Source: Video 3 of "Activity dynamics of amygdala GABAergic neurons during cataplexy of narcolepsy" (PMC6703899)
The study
The authors image calcium in GABAergic neurons of the central amygdala in freely moving orexin-knockout (narcoleptic) VGAT-Cre mice and controls, across sleep, waking and cataplexy (sudden loss of muscle tone while awake), with and without predator odor.

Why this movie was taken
It shows one narcoleptic mouse (LR02082418 by the matching figure) around a cataplexy bout classed as spontaneous, i.e. not tied to odor. Top left: miniscope view through an implanted GRIN lens; GCaMP6s, brighter when calcium rises, apparently shown as ΔF/F in grey (scale about -0.054 to 0.166); coloured outlines appear to mark the selected cells. Top right: night-vision video of the tethered mouse in its cage. Bottom: EEG (upper) and neck EMG (lower, muscle activity); the vertical line marks the current time on an axis apparently in seconds. Played at 8x; the line goes from about 707 to 838. Original imaging 10 frames per second. No spatial scale given.

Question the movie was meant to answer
How do the mouse's behaviour, EEG, muscle activity and the calcium signals of the imaged cells relate over this period?

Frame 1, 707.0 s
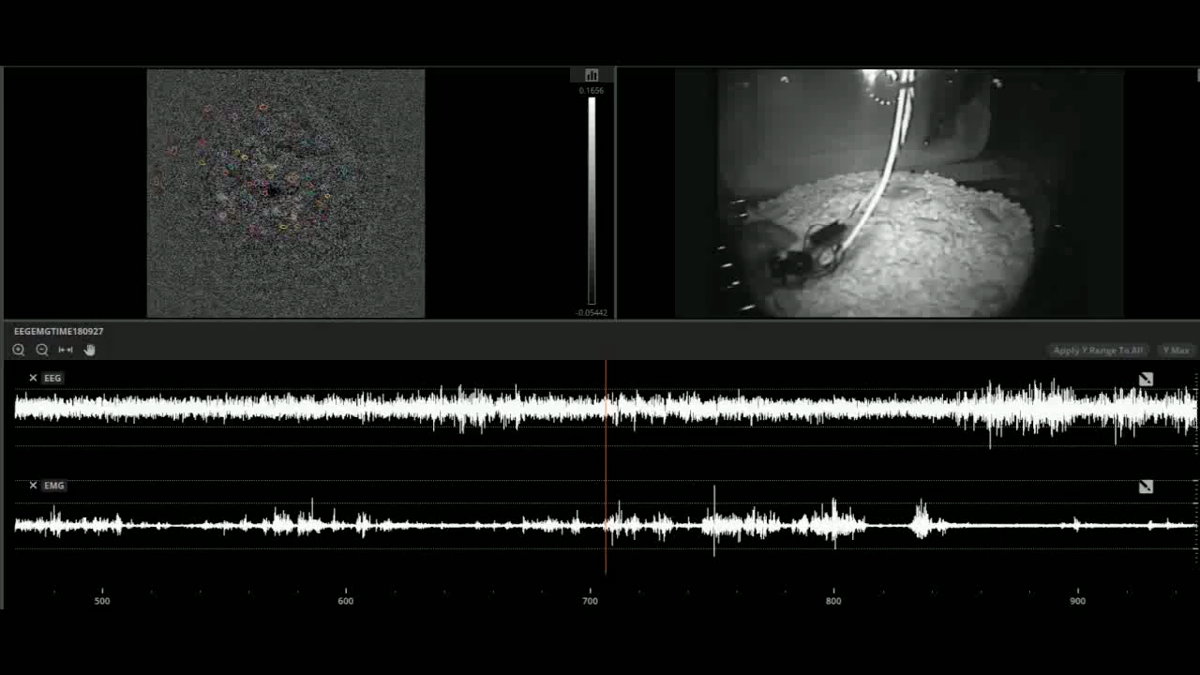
The system is a circuit in which emotion can switch off muscle tone. GABAergic neurons of the central amygdala inhibit brainstem targets, including the periaqueductal grey and neighbouring tegmentum, that normally hold REM-sleep-like paralysis in check. In healthy animals, orexin neurons are thought to reinforce these targets and stabilise waking. This mouse lacks orexin, so amygdala inhibition can probably tip the circuit into atonia while the animal is awake: cataplexy. GCaMP6s reports calcium in these neurons, a slow proxy for firing, while EEG and neck EMG report cortical state and muscle tone. The experiment asks whether the cells' activity changes as tone is lost.

The mouse is now probably awake and starting to move. Its neck muscles burst into activity at the time line after a mostly quiet stretch, and the cortex shows a fairly low-amplitude EEG. It crouches at the edge of the bedding, though a still cannot establish movement. Most outlined neurons sit near baseline, a few perhaps slightly raised, with one dark patch in mid-field below its reference level; no strong population activation is evident. The displayed trace already reveals that the EMG falls abruptly near 812 s after vigorous activity, stays flat for about 20 s, then recovers briefly: the candidate cataplexy bout.

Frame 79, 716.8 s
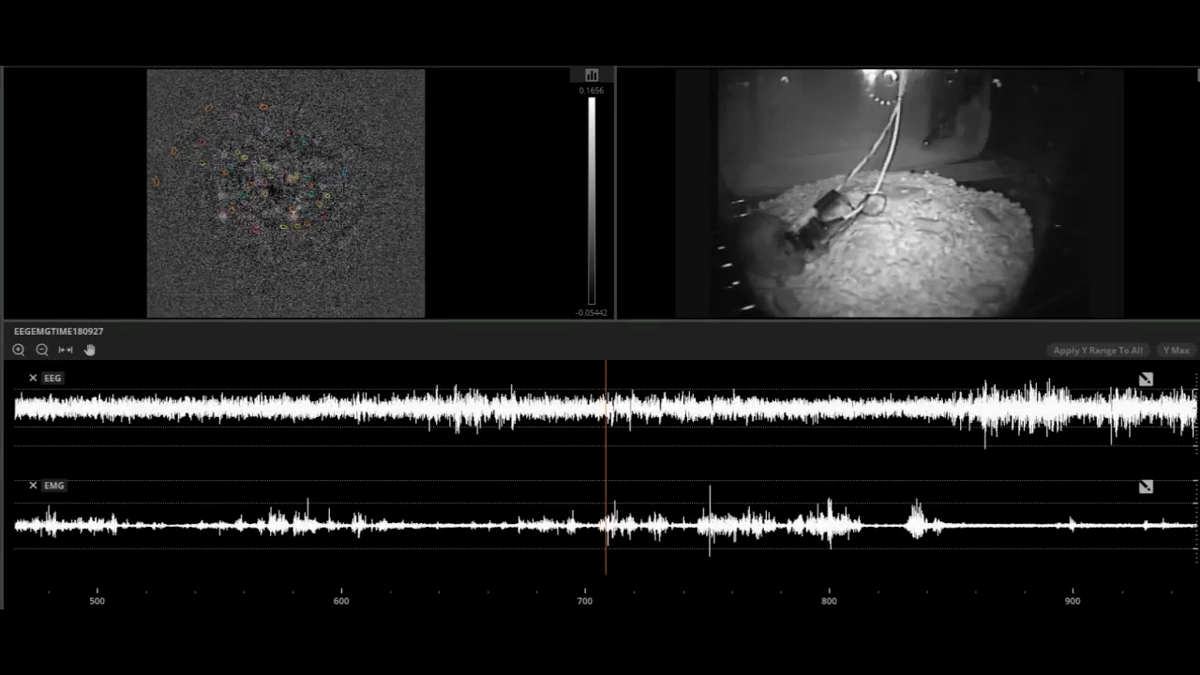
The mouse is awake and moving: motor drive now engages the neck and body as it raises its head from the edge of the bedding and turns. The neck muscles are firing in the burst that began at the time line, and the EEG stays low in amplitude, so cortex and muscle both support active waking. This strengthens the earlier inference of movement onset. The display's own time axis advances only about 2 s, to roughly 709 s, because playback was held at first, so the mouse's apparent stillness before this says nothing about its behaviour.

Several amygdala neurons, mainly in the lower and central part of the cluster, look modestly brighter, while most stay near baseline and the dark patch persists. A few GABAergic cells may be recruited with movement or arousal, but brain motion under the lens could add to this patchiness. No population-wide calcium rise is evident, and muscle tone is intact.

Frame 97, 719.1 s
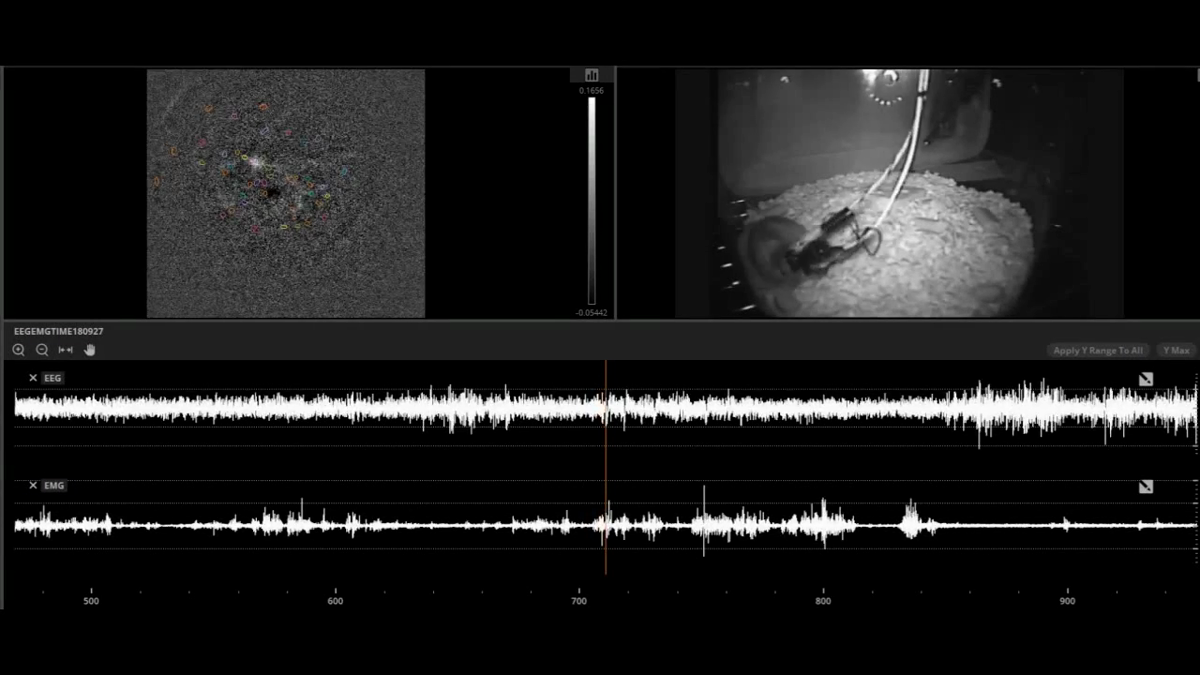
The mouse stays awake with neck tone intact, making small head and body adjustments at the edge of the bedding and then lowering and turning its head more clearly at the end. The display's clock advances from about 709 to 711 s, within the same EMG burst, while the EEG remains low in amplitude.

Amygdala signals change from one set of cells to another instead of building up together. The modest brightening low in the cluster fades within about a second, which weakens the idea of sustained recruitment there. One cell-sized site in the upper-central cluster then brightens within about half a second, just as the head moves. A burst of firing in one GABAergic neuron, or a close pair, could raise GCaMP6s this quickly. The dark patch in mid-field stays in place, within about a tenth of a cell's width, so a shift of the tissue under the lens is a weak explanation; a slow decay as the head settles would further favour calcium. This local change occurs with muscle tone preserved, so it does not mark cataplexy.

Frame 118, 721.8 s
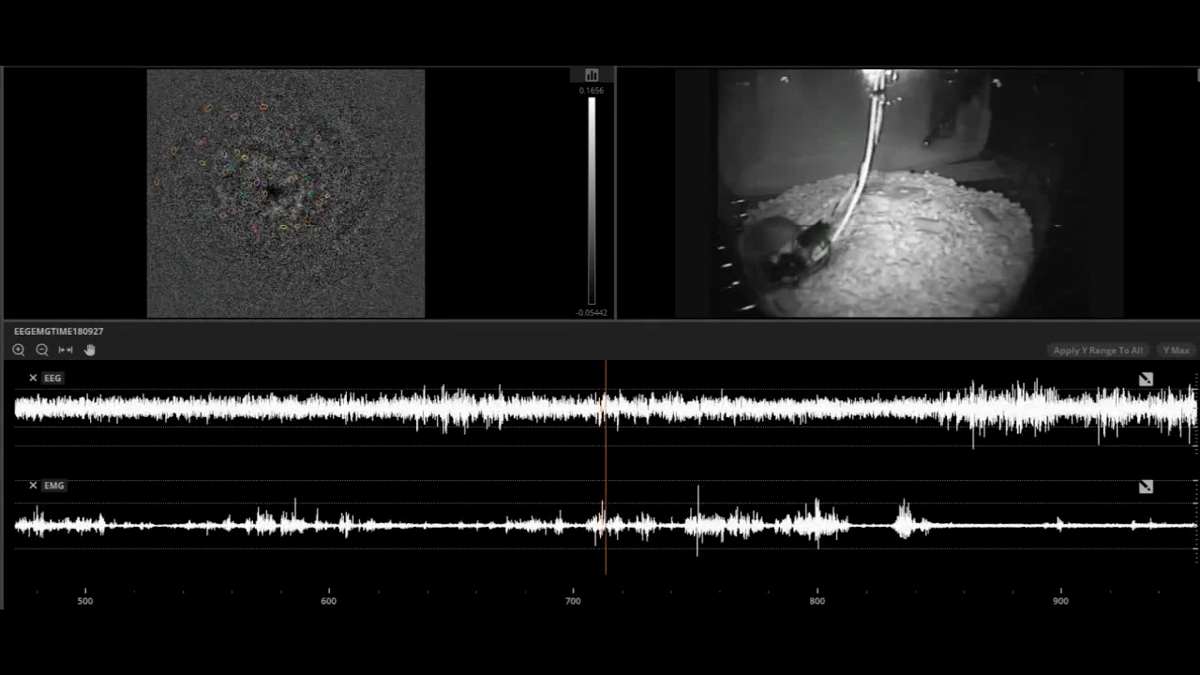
The mouse stays awake with neck tone intact, turning its head down toward its flank and then partly back, perhaps the start of grooming or postural adjustment. The display's clock moves from about 711 to 713.5 s, still within the intermittent EMG activity, with no clear change in the EEG.

The compact group of amygdala neurons that brightened abruptly now loses its signal over about 1 to 2 s. It dims in place while the head goes on changing position, which favours a brief calcium transient over tissue shift: a short volley of spikes, then calcium clearance and GCaMP6s decay. The event was therefore not sustained, and tone continued through it. A few cells lower in the cluster brighten weakly and briefly as this signal fades, too faintly to call a second recruitment. The dark patch outlasts the transient, now with a mottled brighter surround, so it probably reflects displacement or a reference-level offset more than inhibition of those neurons.

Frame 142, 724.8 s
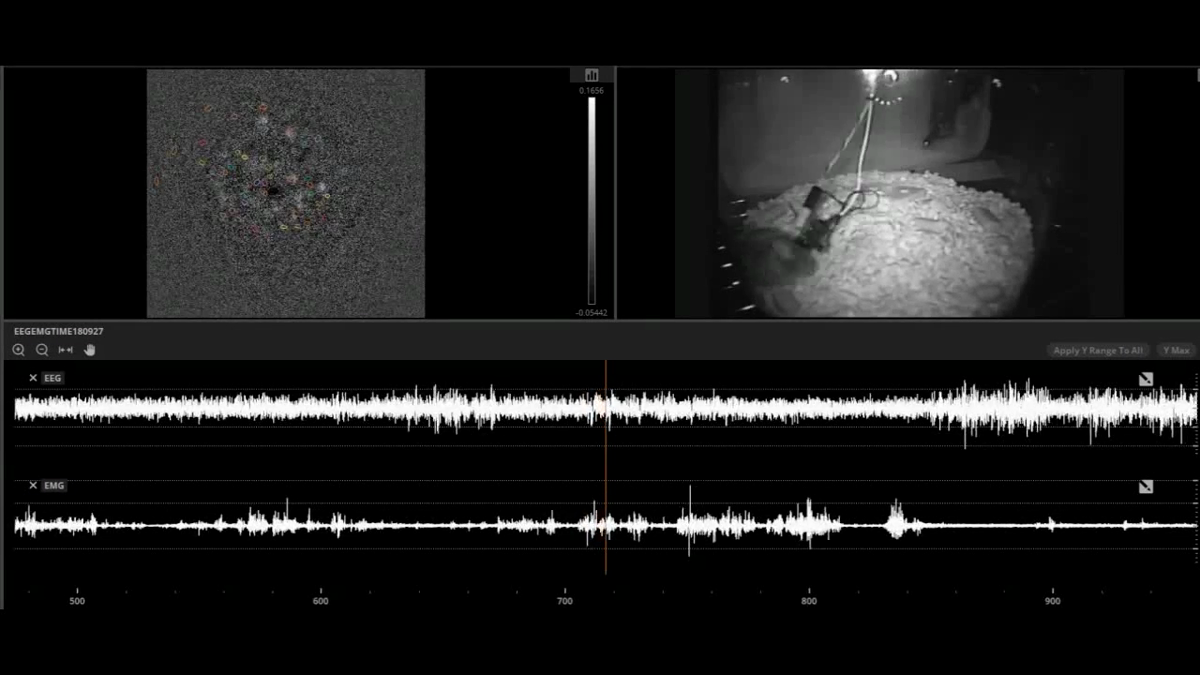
The awake mouse moves from one posture to another, and several amygdala neurons become active as it does so. It turns its head farther toward its flank and holds there for about a second, then swings back and lifts its head and shoulders, which requires strong neck drive. The display's clock moves from about 713.5 to 716.7 s, still within intermittent EMG bursts, with no clear change in the EEG.

During the hold, most GABAergic cells stay near baseline. As the head swings back, GCaMP6s rises first in a cell beside the dark patch and more faintly in one near the top of the cluster, then in several scattered cells in the upper and right parts. These separate, cell-sized rises suggest sparse recruitment linked to reorienting or arousal, though the rapid head movement could still add displacement signal. The dark patch barely shifts, which argues against a large movement of the whole field. With tone preserved, this activity is compatible with active waking and is not specific to cataplexy.

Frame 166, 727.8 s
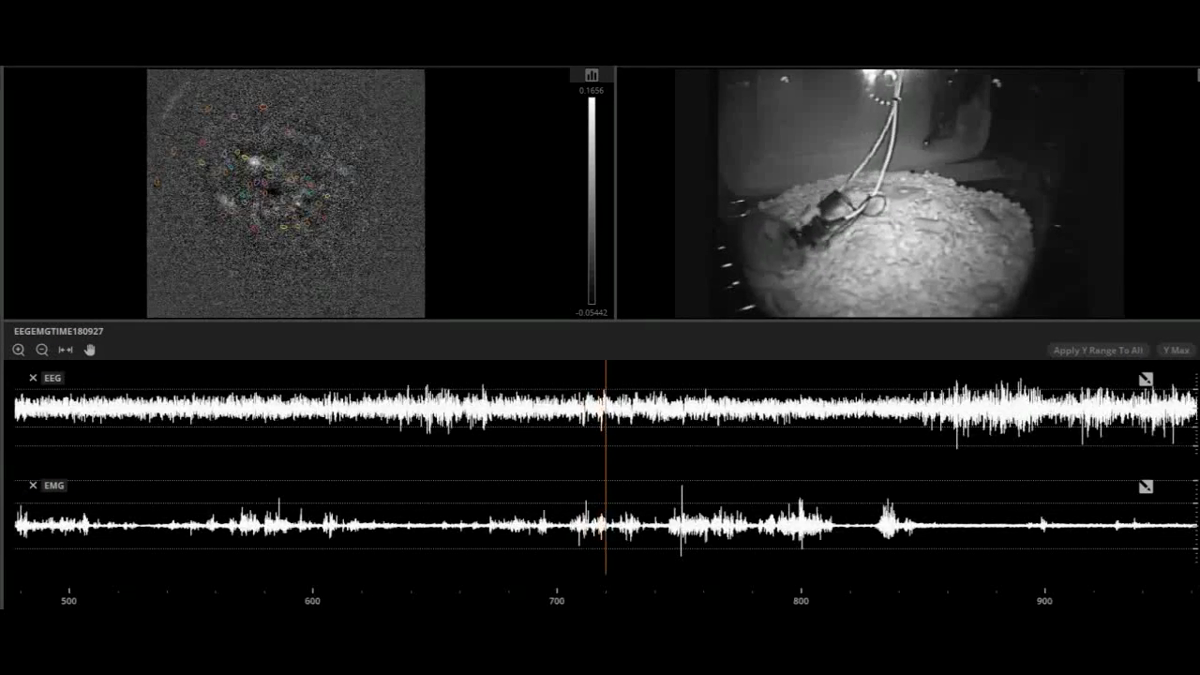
The awake mouse completes its turn, raising its head and swinging it, then holding a lower, extended posture over the bedding with only small adjustments. Neck drive remains intermittent and the EEG steady as the display's clock moves from about 717 to 720 s, so this relative stillness is a pause in active waking, not atonia.

The sparse GCaMP6s rises that accompanied the reorientation fade during the hold, returning most GABAergic neurons close to baseline. At the end, the same upper-central site that fired near 711 s brightens again, to a similar level and in the same place, with a weaker rise in a lower group, as the head shifts. A second event from one fixed, cell-sized spot is what repeated firing of one neuron would look like, and it strengthens the earlier reading as calcium. A faint arc at the lens margin appears with it, as it did with the first event, but not during the larger head swing near 717 s. The arc therefore goes with the cell more than with movement. Light from neurons off the lens axis, smeared by its astigmatism, is a likelier source than a tissue shift; GRIN lenses are known for such aberration [PMC10838304].

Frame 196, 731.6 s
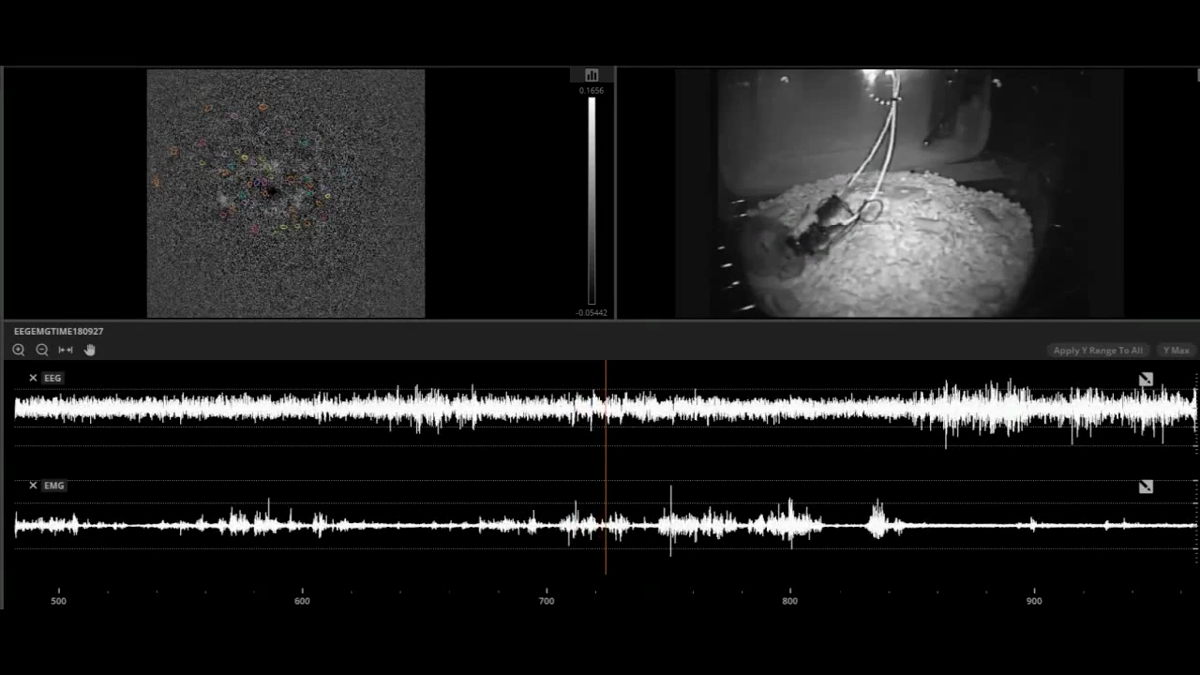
The awake mouse pauses between bursts of neck activity, keeping its extended posture over the bedding and making only small head adjustments. The display's clock advances from about 720 to 724.5 s, most of it in a low-EMG gap of a few seconds, with the EEG unchanged and the next burst just ahead. The neck needs little phasic drive to hold still, so reduced EMG alone does not indicate cataplexy. The mouse shows no visible collapse, and this gap is far shorter than the flat stretch after 812 s.

The upper-central amygdala signal falls over about 2 s, leaving faint, scattered brightness around the dark patch. That is the course expected of GCaMP6s after a brief volley of spikes, and it runs while the head is nearly still, so movement cannot set its pace. The margin arc fades with it, again following the cell. The low signal during the rest of the pause shows no sustained population recruitment: this neuron fires around small head movements and the imaged group is otherwise quiet.

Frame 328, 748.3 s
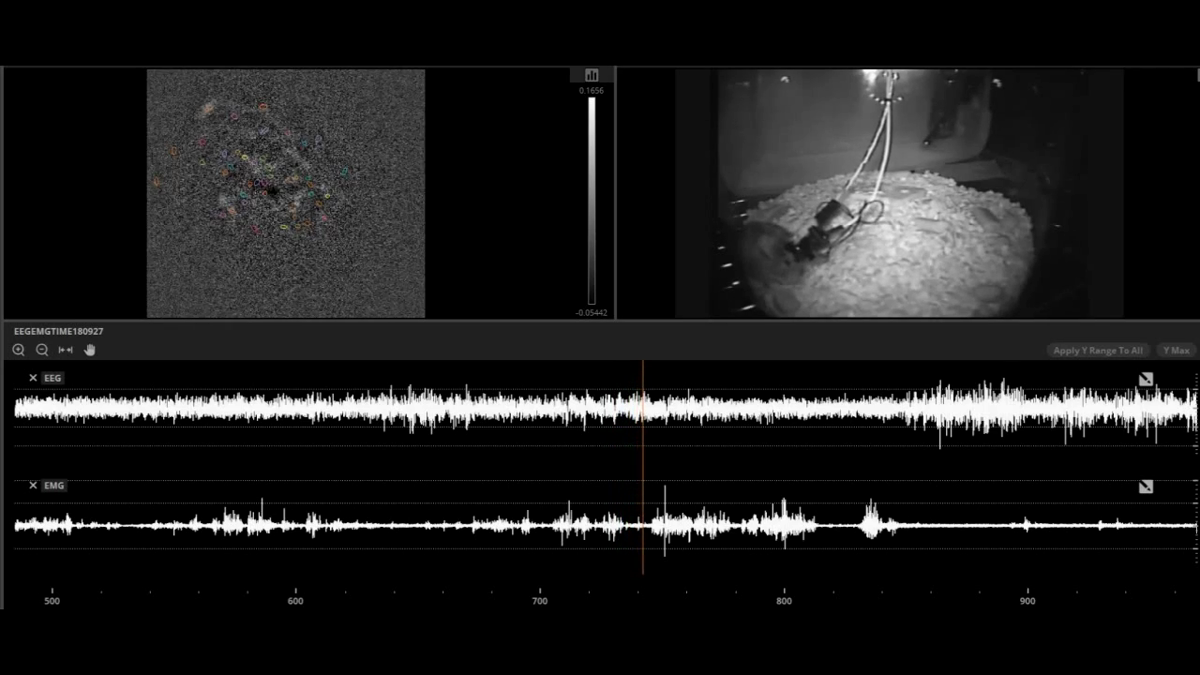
The awake mouse makes another brief head movement and then rests, and two amygdala neurons fire in turn around that movement. As the display's clock runs from about 724.5 to 742 s, neck EMG bursts until about 733 s and then stays low. The mouse holds its crouched posture without visible collapse, so this is probably quiet waking.

A cell beside the dark patch brightens for about a second near 725.5 s, as the head starts to move after a still moment. The upper-central site follows: bright by 727 s, strongest near 728.5 to 730 s as the head is raised and turned, half as bright at 731 to 733 s after the head lowers, and near baseline by 736 s. This is its third and largest event, and its slow, stepped decline at a fixed position points to repeated firing in one GABAergic neuron or a close pair.

At the end, a spot at the upper-left margin brightens with faint arcs while the head is almost still and EMG is low. Low muscle activity therefore does not keep the field silent, and with so little movement a neuron near the lens edge is a likelier source than tissue shift.

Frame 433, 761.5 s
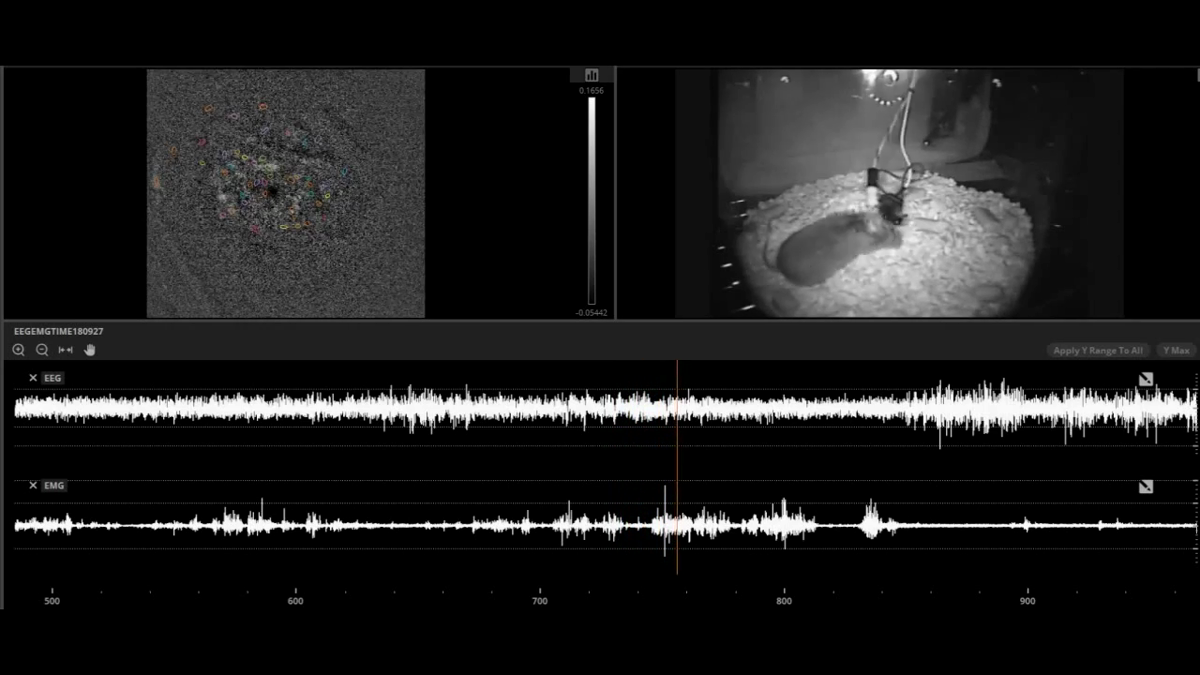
The mouse leaves quiet waking and begins moving around, while its imaged amygdala neurons stay almost silent. As the display's clock goes from about 742 to 756 s, it stays still for about 2 s, lifts and turns its head from about 745 s, swings back by 751 s, then extends its body and walks out onto the bedding. Neck EMG rises from about 746 s and is sustained. The single tall deflection near 751 s could be a jerk or cable artifact. This return of motor drive supports reading the preceding low-EMG period as rest, not cataplexy.

The upper-left margin spot decays gradually over about 4 to 5 s, first while the mouse is still and then on through the start of the head turn, which fits GCaMP6s clearing and not a displacement. The upper-central neuron that fired three times earlier stays at baseline throughout. Vigorous turning and walking therefore neither recruit these GABAergic cells by themselves nor produce false cell-sized signals; they bring only thin paired streaks across the upper cluster near 754 s. That makes the earlier cell-sized events easier to accept as firing.

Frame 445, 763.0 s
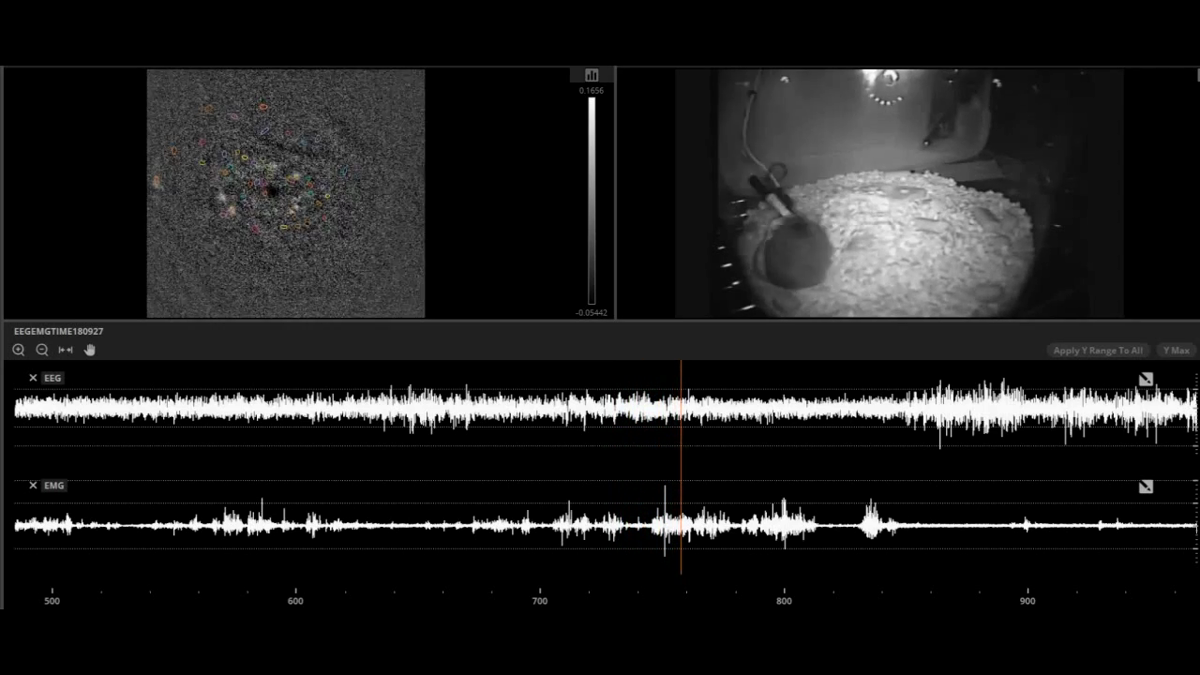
The awake mouse interrupts its advance and reorients with full motor control, and a small set of amygdala neurons becomes weakly active. As the display's clock moves from about 756 to 757.7 s, it lifts and turns its head, then pivots around its hindquarters to face away toward the back of the cage. Neck EMG stays active and the EEG shows no clear change, so its compact, rounded outline is a turned body with tone preserved, not a collapse.

The upper-central neuron stays at baseline, but neighbouring spots in the left-hand part of the cluster brighten faintly, and a lower-right cell flashes for well under a second. The left-hand spots last for about a second as the head passes through several positions, which modestly favours calcium entry during firing over a single displacement. Streaks persist above the dark patch, however, so motion still contributes. This probably reflects sparse, low-level recruitment of a few GABAergic cells during reorientation, not a population-wide build-up toward cataplexy.

